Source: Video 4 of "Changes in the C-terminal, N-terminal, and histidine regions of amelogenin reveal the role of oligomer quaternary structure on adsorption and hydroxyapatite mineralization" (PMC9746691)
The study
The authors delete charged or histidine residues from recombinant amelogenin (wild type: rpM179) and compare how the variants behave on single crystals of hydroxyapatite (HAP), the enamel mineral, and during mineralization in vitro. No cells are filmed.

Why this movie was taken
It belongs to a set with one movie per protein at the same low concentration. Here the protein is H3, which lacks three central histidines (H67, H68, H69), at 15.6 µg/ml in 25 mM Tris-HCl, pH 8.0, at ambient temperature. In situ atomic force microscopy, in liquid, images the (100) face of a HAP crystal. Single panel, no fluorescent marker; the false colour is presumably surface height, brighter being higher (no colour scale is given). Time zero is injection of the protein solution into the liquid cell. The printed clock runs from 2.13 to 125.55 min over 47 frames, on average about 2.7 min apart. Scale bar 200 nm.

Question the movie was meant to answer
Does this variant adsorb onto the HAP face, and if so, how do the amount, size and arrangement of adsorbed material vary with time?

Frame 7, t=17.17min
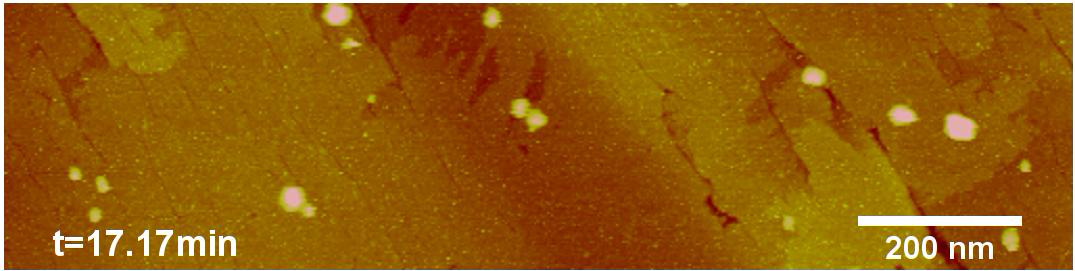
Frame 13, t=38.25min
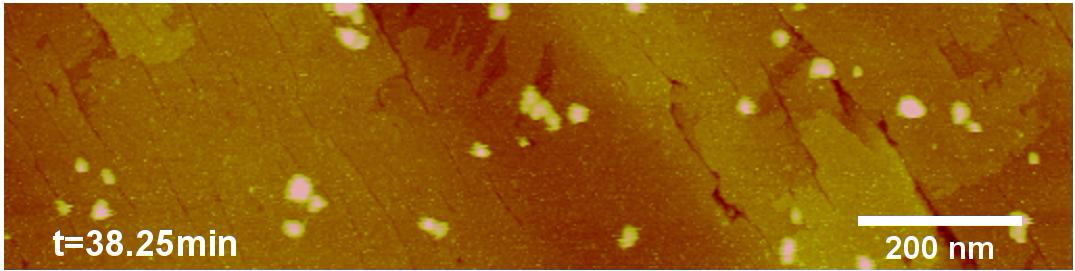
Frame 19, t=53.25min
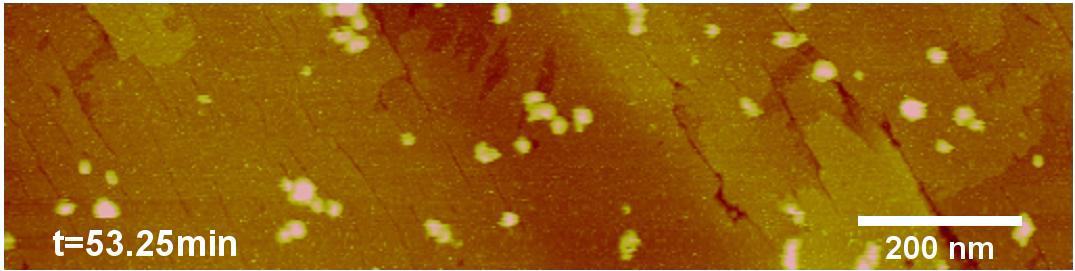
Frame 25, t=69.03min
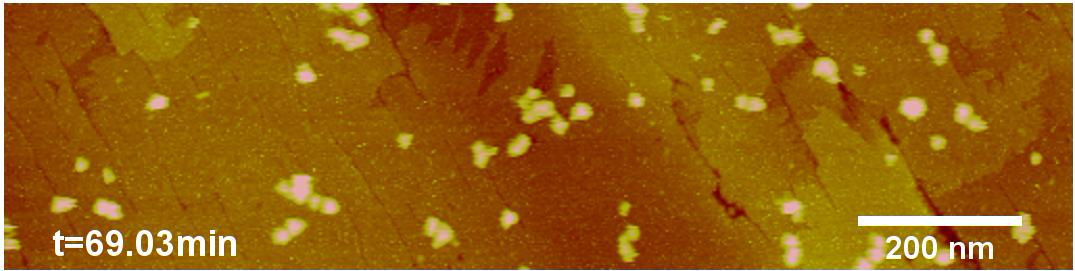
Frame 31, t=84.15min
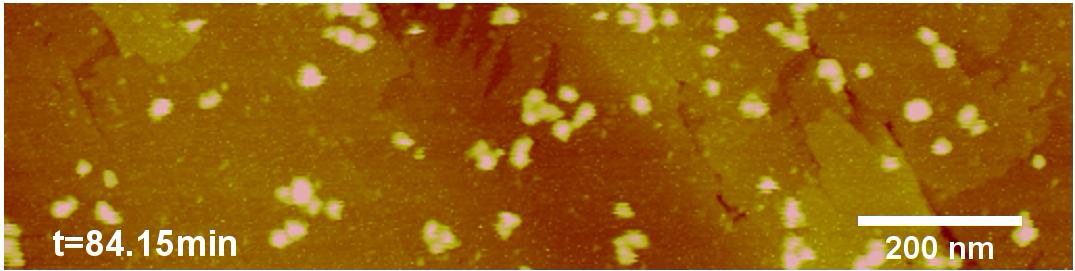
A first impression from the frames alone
Low spots hold one site for very different times, then become particles of similar size. Seen: at least four sites start as low spots and later become tall, compact particles without clearly moving. The upper site does so within about 5-8 min (frames 15-18). The lower site stays a speck from about frames 10-13 to 18, then enlarges over frames 19-20. The left site stays low from about frame 11 to the high 70s of minutes and is tall by frame 31. The raised-terrace site is low from about frame 22 and tall by frame 31. Inference: a variable lag followed by a similar end size (about 15-25 nm) resembles nucleation on the mineral with a size-limited assembly step, rather than only landing of preformed nanospheres. Anchoring of a loosely held assembly, or a second assembly landing on a marked site, remain possible. This is the clearest sign here that H3 particles may be built on the crystal.

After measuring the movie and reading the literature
Enamel-protein particles often grow from low surface spots
In one movie of an altered enamel protein on its mineral, 8 of 19 uncrowded new particles rose where a low spot had already sat for several scans, while others appeared between one scan and the next, and a fixed final size could not be tested.

Amelogenin H3 covers hydroxyapatite sparsely, so single sites can be followed. The reader saw low spots that later become tall particles at the same place. That is real in this movie. The lower site creeps from about 85-100 to 160 colour units over frames 9-18, then reaches 258 and 333 in the next two scans. The left site stays at a fluctuating intermediate level for about 45 min. The raised-terrace site ramps from frame 20 to 31. The upper site passes through the low state in one scan. Two particles in the same scans hold their height to frame 30, so tip or colour change is not the cause; afterwards one control also rises.

Of 50 new tall sites, 31 were too crowded to judge. Of the other 19, eight already had a low spot two to four scans earlier, where places close by predict 0.17. Against a single route, up to six of the 19 show no earlier spot. That is an upper limit: the upper site is among them, because its visible spot lay just outside the matching radius.

The shared final size fails as a claim. Most tall particles reach the top of the colour map, which makes heights look alike, and footprints differ. A size-limited assembly step is therefore untested.

What is seen is a low spot followed by a tall particle. What is untested is the cause. The best reading is that small bound units recruit further protein in place. A second assembly landing on a marked site, or a defect that attracts both, cannot be separated from this; loose particles becoming anchored could explain the flickering sites. Raw heights and protein-free buffer would decide.

It is not shown to repeat. Delta, the only other movie counted, gave 3 of 25 sites against 5.35 expected, though its registration is doubtful. The other variants were only viewed.

The supplement adds a caution. The H3 panel of Fig S2, labelled as bare crystal before injection, already holds the large and the small right-hand particles and looks like the movie's first frame. Those particles cannot be counted as H3; the four growing sites were at background in frames 6-8, apart from small specks. Fig S3 shows near-full H3 coverage at 125 µg/ml by 2 min, where no site can be followed.

The paper reports H3 coverage, a broad height distribution and 'wider assemblies of oligomers', and growth by aggregation only for second-layer H8. What remains is a modest site-by-site account of a familiar kind of surface assembly; the group's 2015 and 2019 papers were not available to check.

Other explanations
1. A second preformed assembly lands on or beside a marked site. For: fast final rise (lower f18-f19), DLS nanospheres of 12 nm which a tip of radius <10 nm could widen (inference). Against: ramps. A form of recruitment, not separable here; about 22% as main route.
2. A loosely held whole particle, swept by the tip, looks low until anchored. For: fluctuating histories (left). Against: compact lower spot with nearly steady rise. About 14%, higher for the left site.
3. Tip or display change. Against: controls flat to f30. About 3% for onset; contributes after f31.
4. Chance overlap or a favoured neighbourhood. Against: local-ring expectation 0.17. Under 1%. A site defect that both holds specks and attracts protein is not excluded and would look like 1.

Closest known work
PMC9746691 (opened, source; the nearest): same protein, surface and movie. It reports coverage, heights and wider H3 assemblies, and aggregation of smaller into larger adsorbates for second-layer H8. What is left as new: the site-by-site history of first-layer H3, with an 8 of 19 count.
PMC5343934 (listing only; S-layer protein on silicon): adsorption then slower reassembly; different protein, surface and crystalline product.
PMC6704365 (listing only; SbpA by real-time AFM): protein crystal growth on a surface; not isolated particles.
Tao et al. 2015 and 2019, the source group's own earlier AFM work, were not found in the searches and not read; they could already describe this.

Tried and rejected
Tip or display change as cause of the rise: rejected to f30. Chance overlap: rejected against random and local-ring places. Common end size: not testable. Replication in Delta: first count unreliable, second came out against (3/25 vs 5.35 expected), registration doubtful. The small right-hand particle as an H3 particle that never grew: withdrawn, as Fig S2 labels it pre-injection; it is kept only as an inert height control. 31 of 50 H3 sites were too crowded to test. Checks failed as scripts; a check failed after printing coordinates.

